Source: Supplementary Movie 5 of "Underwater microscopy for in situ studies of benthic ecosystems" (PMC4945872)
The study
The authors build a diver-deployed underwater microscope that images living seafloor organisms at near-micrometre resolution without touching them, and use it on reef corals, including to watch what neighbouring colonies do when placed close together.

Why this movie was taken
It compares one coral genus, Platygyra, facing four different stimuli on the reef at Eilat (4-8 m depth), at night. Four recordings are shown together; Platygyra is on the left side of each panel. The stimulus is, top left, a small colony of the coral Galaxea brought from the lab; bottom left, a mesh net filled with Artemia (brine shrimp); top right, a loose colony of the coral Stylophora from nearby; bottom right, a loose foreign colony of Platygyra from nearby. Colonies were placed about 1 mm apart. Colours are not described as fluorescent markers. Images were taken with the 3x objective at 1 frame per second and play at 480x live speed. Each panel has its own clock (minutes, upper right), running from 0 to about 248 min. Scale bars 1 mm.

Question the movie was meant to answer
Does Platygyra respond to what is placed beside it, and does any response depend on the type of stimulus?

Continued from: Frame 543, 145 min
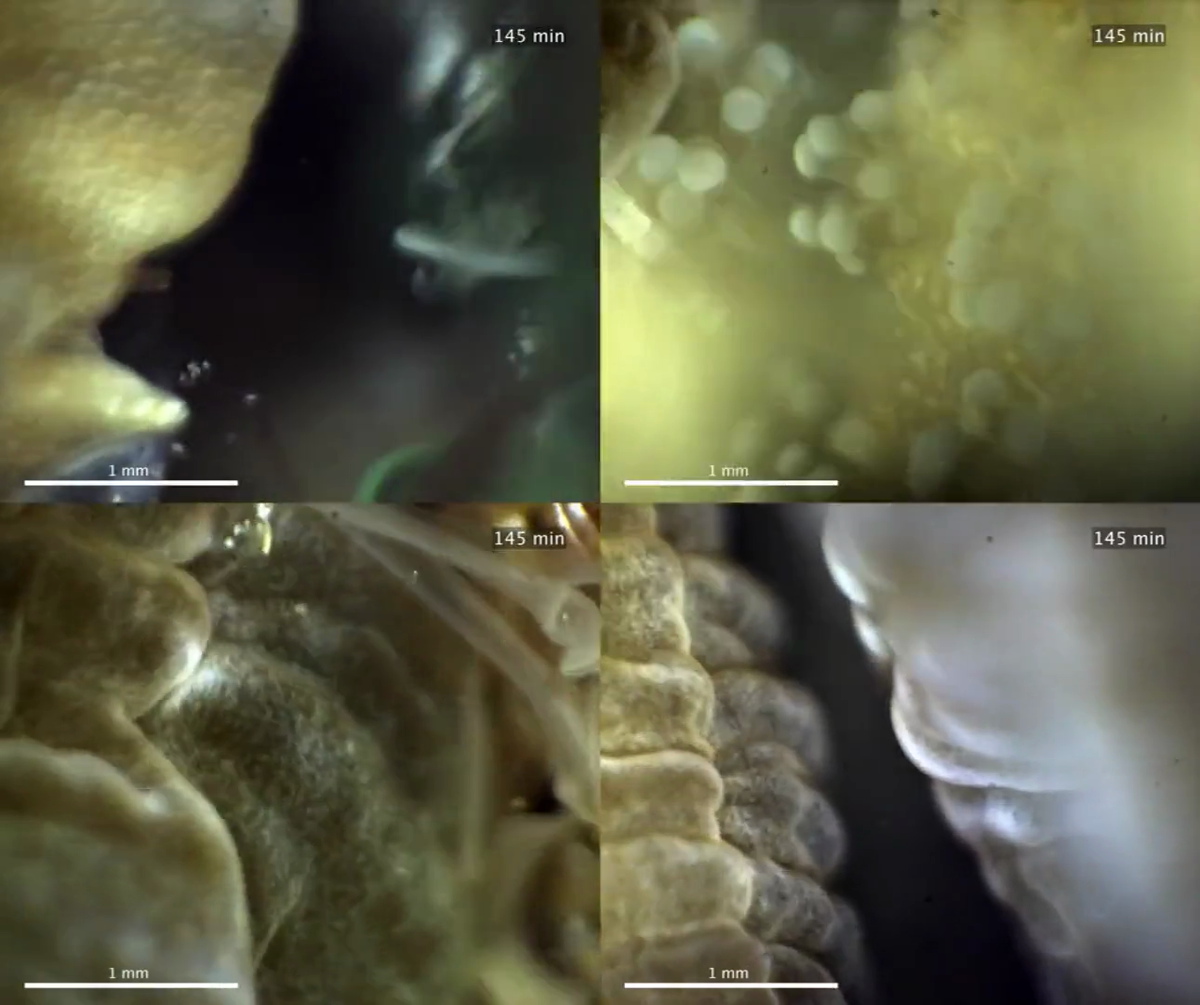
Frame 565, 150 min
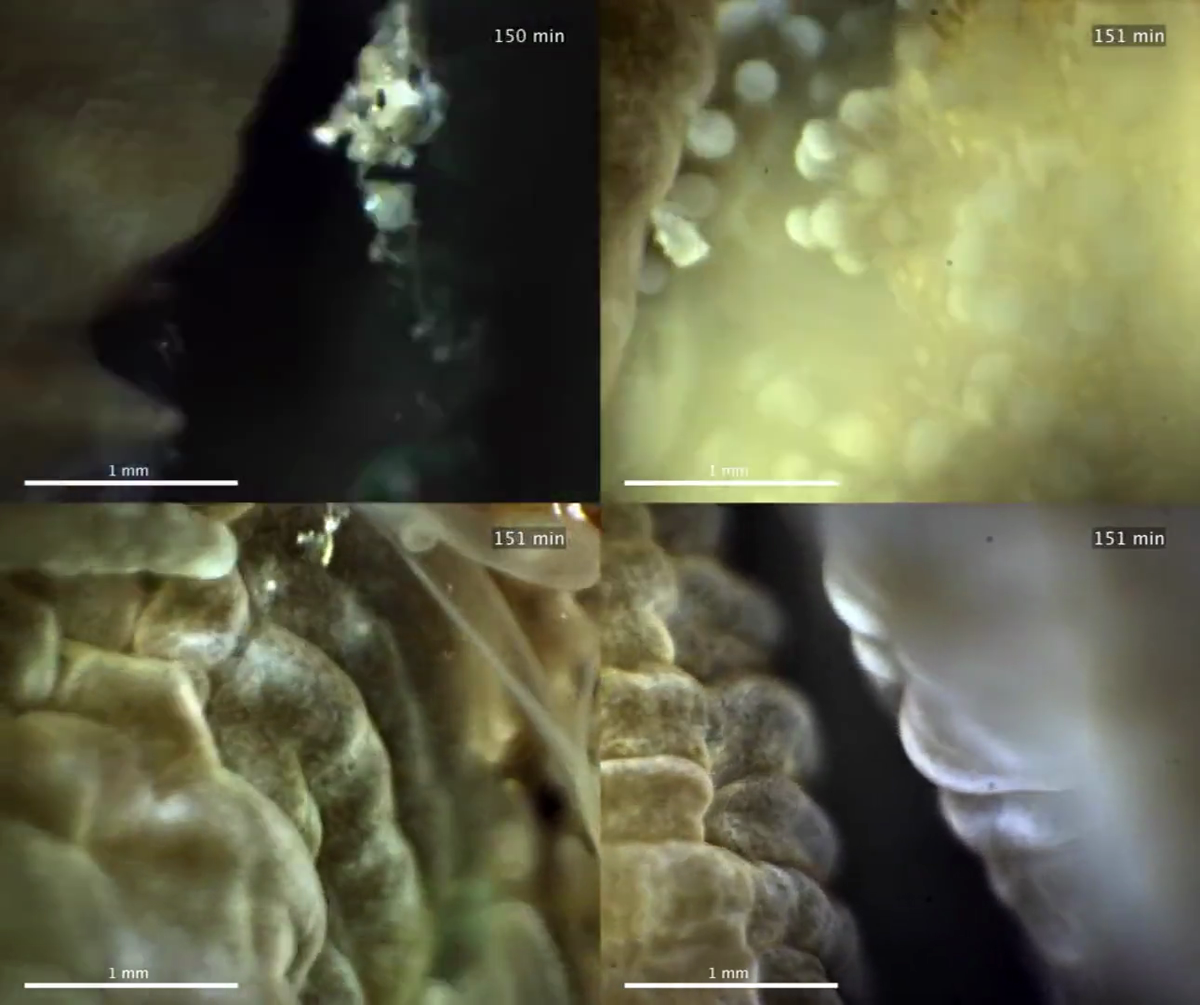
Beside the Artemia, Platygyra is redistributing its inflation rather than starting a clear new digestive bout. The main swelling bulges toward the mesh over about five minutes, while the thin fold ahead of it gathers into a thick, lobed ridge. The upper lobe shrinks after about 149 minutes and a blunt flap appears above it. These opposing changes fit gut fluid being squeezed between compartments by local muscle contraction. Pale bodies at the mesh briefly form a hairpin at 146 minutes, then a broad translucent lobe; filaments remain possible, but no connection is visible.

Platygyra also advances toward Stylophora by roughly 0.2 mm. A pale fragment at its margin shifts with it, supporting tissue expansion rather than clearing haze alone. Stylophora's tentacles stay open beside it, without visible injury or attack.

Particle-laden clumps repeatedly pass between Platygyra and Galaxea, probably mucus carried by water, since neither colony visibly extends tissue to them. The paired Platygyra colonies change little, their gap intact.

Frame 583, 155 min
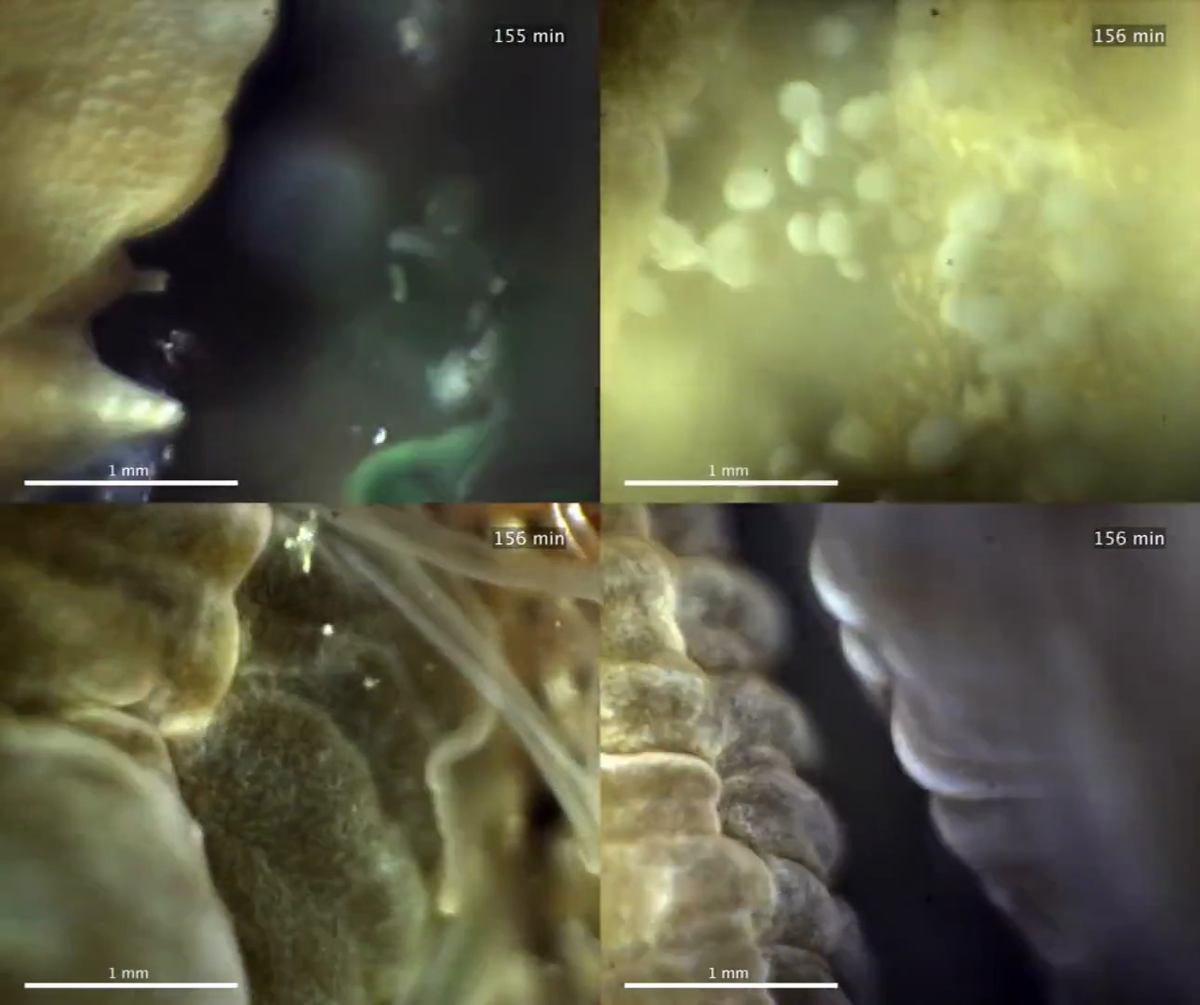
Platygyra is again sending out extensions beside the Artemia while flattening its tissue. The flap I noted at 150 minutes now looks more like a tentacle: it sweeps over the fold as a blunt, pale-tipped finger at 152 minutes, swings back, and is gone by 154. Near the mesh, a slender cord forms a hairpin that persists for about three minutes, then opens into a kinked strand by 155. This flexible cord fits a mesenterial filament, but its origin remains hidden. Meanwhile the lobed ridge smooths into a broad, speckled sheet, probably as fluid spreads through it and muscles relax.

Galaxea's tentacle tips return, and a particle-bearing thread, probably mucus, briefly spans part of the gap. Platygyra bares its skeletal tooth in the notch as the bulge above it shifts, but nothing crosses. Stylophora's open tentacles shift closer to Platygyra, whose margin may draw back, though haze obscures it; neither visibly attacks. The paired Platygyra colonies barely change.

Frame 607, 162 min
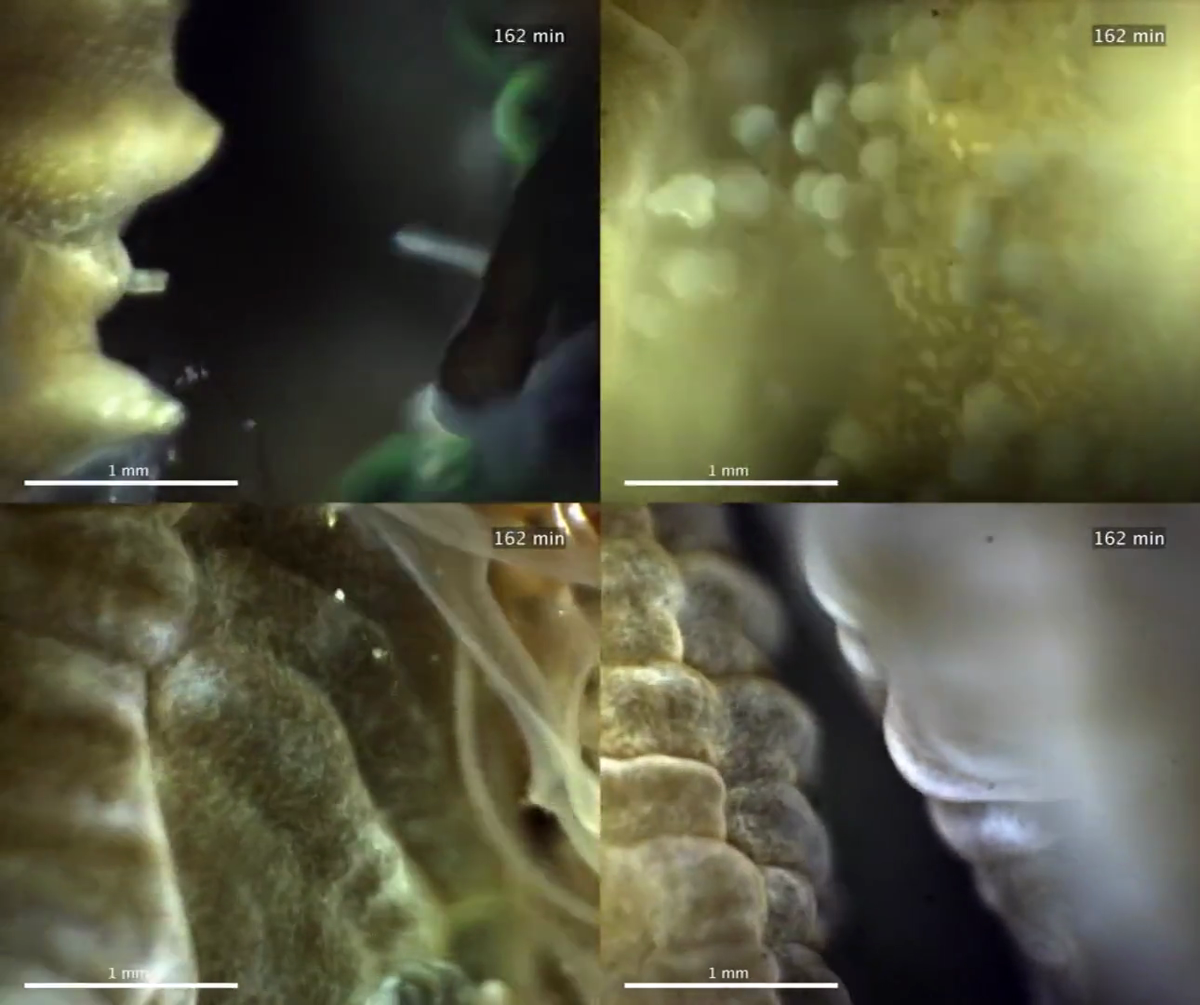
Platygyra abruptly deflates part of its margin facing Galaxea. Its smooth bulge persists to about 159 minutes, then pulls back by about half a millimetre within roughly a minute, leaving tissue drawn tightly over pointed projections by 160. Such speed suggests body-wall muscles expelling gut fluid. A Galaxea tentacle curls into the gap at 157 to 159 minutes without visible contact, and a darker, pale-tipped one comes close only at 161, after the collapse, so a chemical cue or spontaneous contraction remains possible. The skeletal tooth stays fixed as the soft tissue around it moves.

Beside the Artemia, Platygyra draws back its upper lobe while the speckled fold thickens, so inflation is again shifting between compartments. Near the mesh, pale cords change from a hairpin to a smooth arc, and a translucent web with a thick edge stretches beside them by 162 minutes. This resembles mesenterial tissue with its filament, but its origin stays hidden.

One Stylophora polyp appears to contract, though haze limits certainty; its tentacles nearest Platygyra stay open. The paired Platygyra colonies barely change.

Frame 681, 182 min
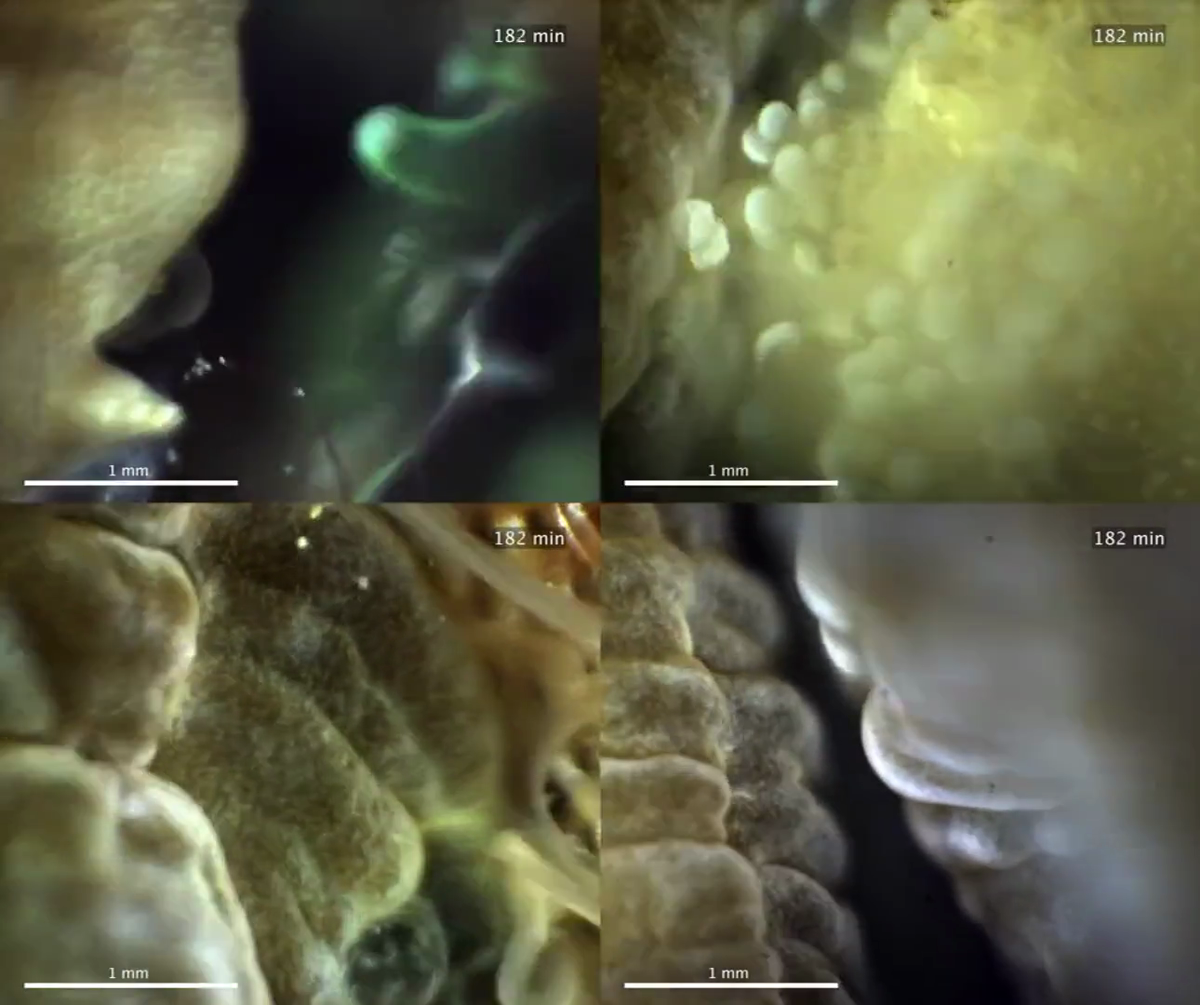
Platygyra mounts another vigorous bout at the Artemia mesh and may now be reaching Stylophora too. Pale cords stretch along the mesh at 165 minutes, coil into open loops by 169, then hook and fold through 178 before mostly withdrawing. Such independent bending strengthens the mesenterial-filament reading, though their base remains hidden. Platygyra's speckled fold meanwhile spreads toward the prey.

Opposite Stylophora, a translucent sheet with a thicker pale edge spans from near Platygyra's margin by 165 minutes, broadens by 178 and is gone by 182. It could be a mesentery bearing a filament, but a tentacle or mucus sheet is possible. Stylophora's nearby tentacles remain expanded, without visible injury.

Facing Galaxea, Platygyra reinflates from about 172 minutes, burying its projections and the probable skeletal tooth, so the earlier collapse was reversible. A dark Galaxea-like tentacle crosses at 178 minutes, perhaps touching, yet Platygyra does not recoil. The paired Platygyra margins swell slightly without attacking.

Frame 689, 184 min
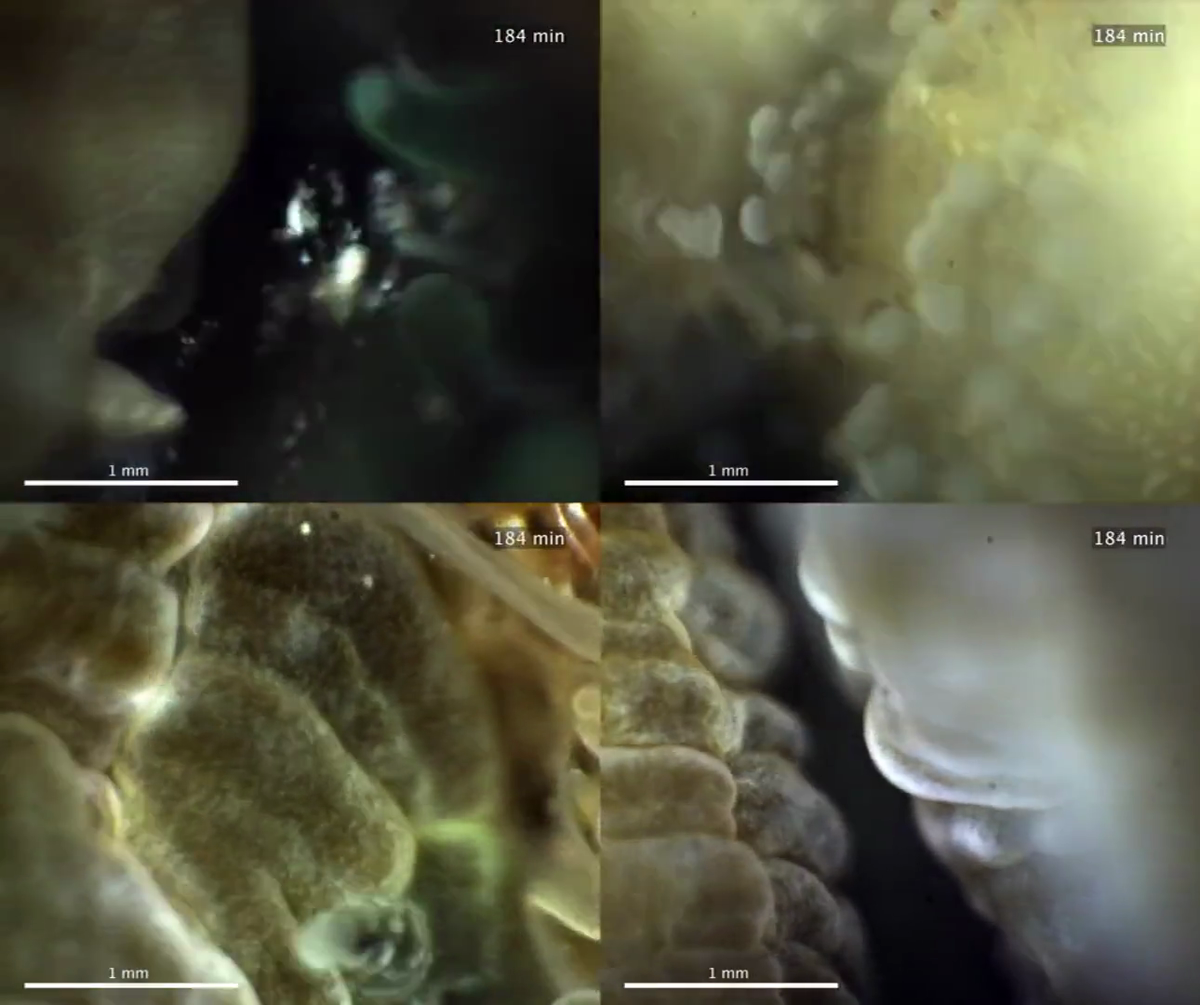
Beside the Artemia, Platygyra rapidly shifts its inflation again: the two lobes behind the speckled fold draw back, the lower by several tenths of a millimetre and mostly within the first minute. The fold keeps its reach toward the prey but rounds up and fills the vacated space, as expected if muscle contraction pushes gut fluid forward. At the fold's lower edge, a translucent, ring-like body studded with pale knobs gains a blunt pale end, while a neighbouring loop withdraws. Its knobs match those on Platygyra's tentacles at 43 to 57 minutes, so it is probably a tentacle curled end-on toward us.

Facing Galaxea, Platygyra lowers a small translucent lobe from under its bulge at 182 to 183 minutes, and it nearly disappears by 184, though dimmer light exaggerates the loss. It never crosses. Particles crowd the gap near Galaxea's tentacles, probably held in mucus.

Stylophora's marginal tentacles seem to draw in, baring brownish tissue, perhaps a partial contraction; shifting haze hides any trigger. One facing Platygyra lobe shrinks slightly opposite the foreign colony, without attack.

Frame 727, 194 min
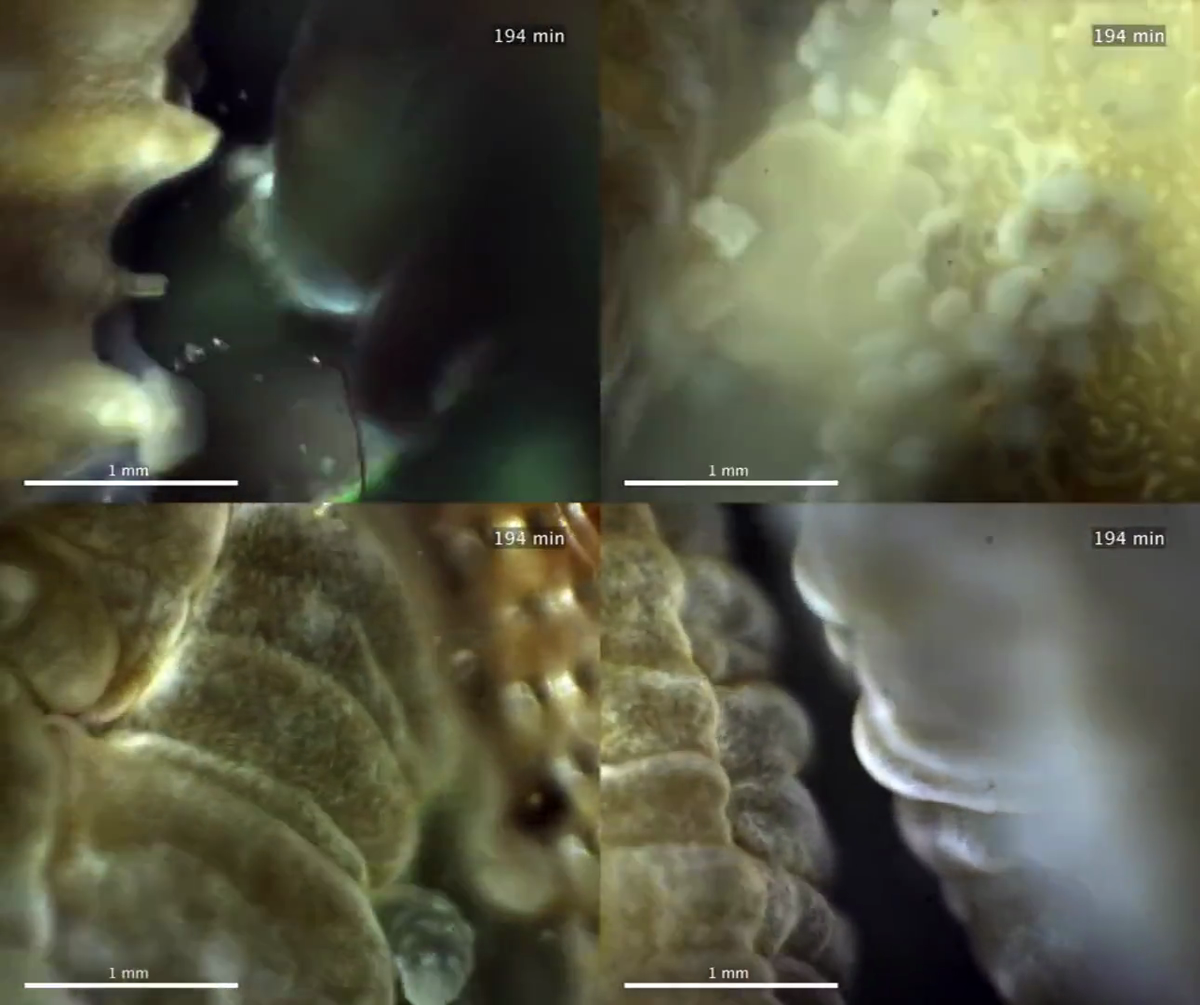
Platygyra now appears to be attacking Stylophora with digestive tissue. As haze clears at 184 to 185 minutes, translucent folds reach Stylophora from Platygyra's side; they coil at its margin by 189, then build into a convoluted mass about 1 mm across by 192. The repeated looping strongly suggests mesenterial filaments, making mucus or a tentacle less likely for the sheet that spanned this gap earlier. Stylophora's nearby ring of tentacles bunches up from 189 to 192, perhaps a defensive contraction; tissue digestion is not demonstrable. That ring was open at 185, so any earlier contraction was local.

Facing Galaxea, Platygyra extends a blunt, pale body at 185 to 187 minutes, a tentacle or early filament, and soft folds swell around its lower projection by 191. A pale-tipped Galaxea tentacle lands on the bulge at 192. Within about half a minute the bulge pulls in by 0.3 to 0.4 mm, and the tip lies against the bared projection. Here the timing favours a touch-triggered contraction, though the collapse at 160 came without visible contact.

At the Artemia mesh, cords loop until 187 and withdraw by 190, while Platygyra's rear lobes later reinflate. The paired Platygyra colonies stay peaceful.

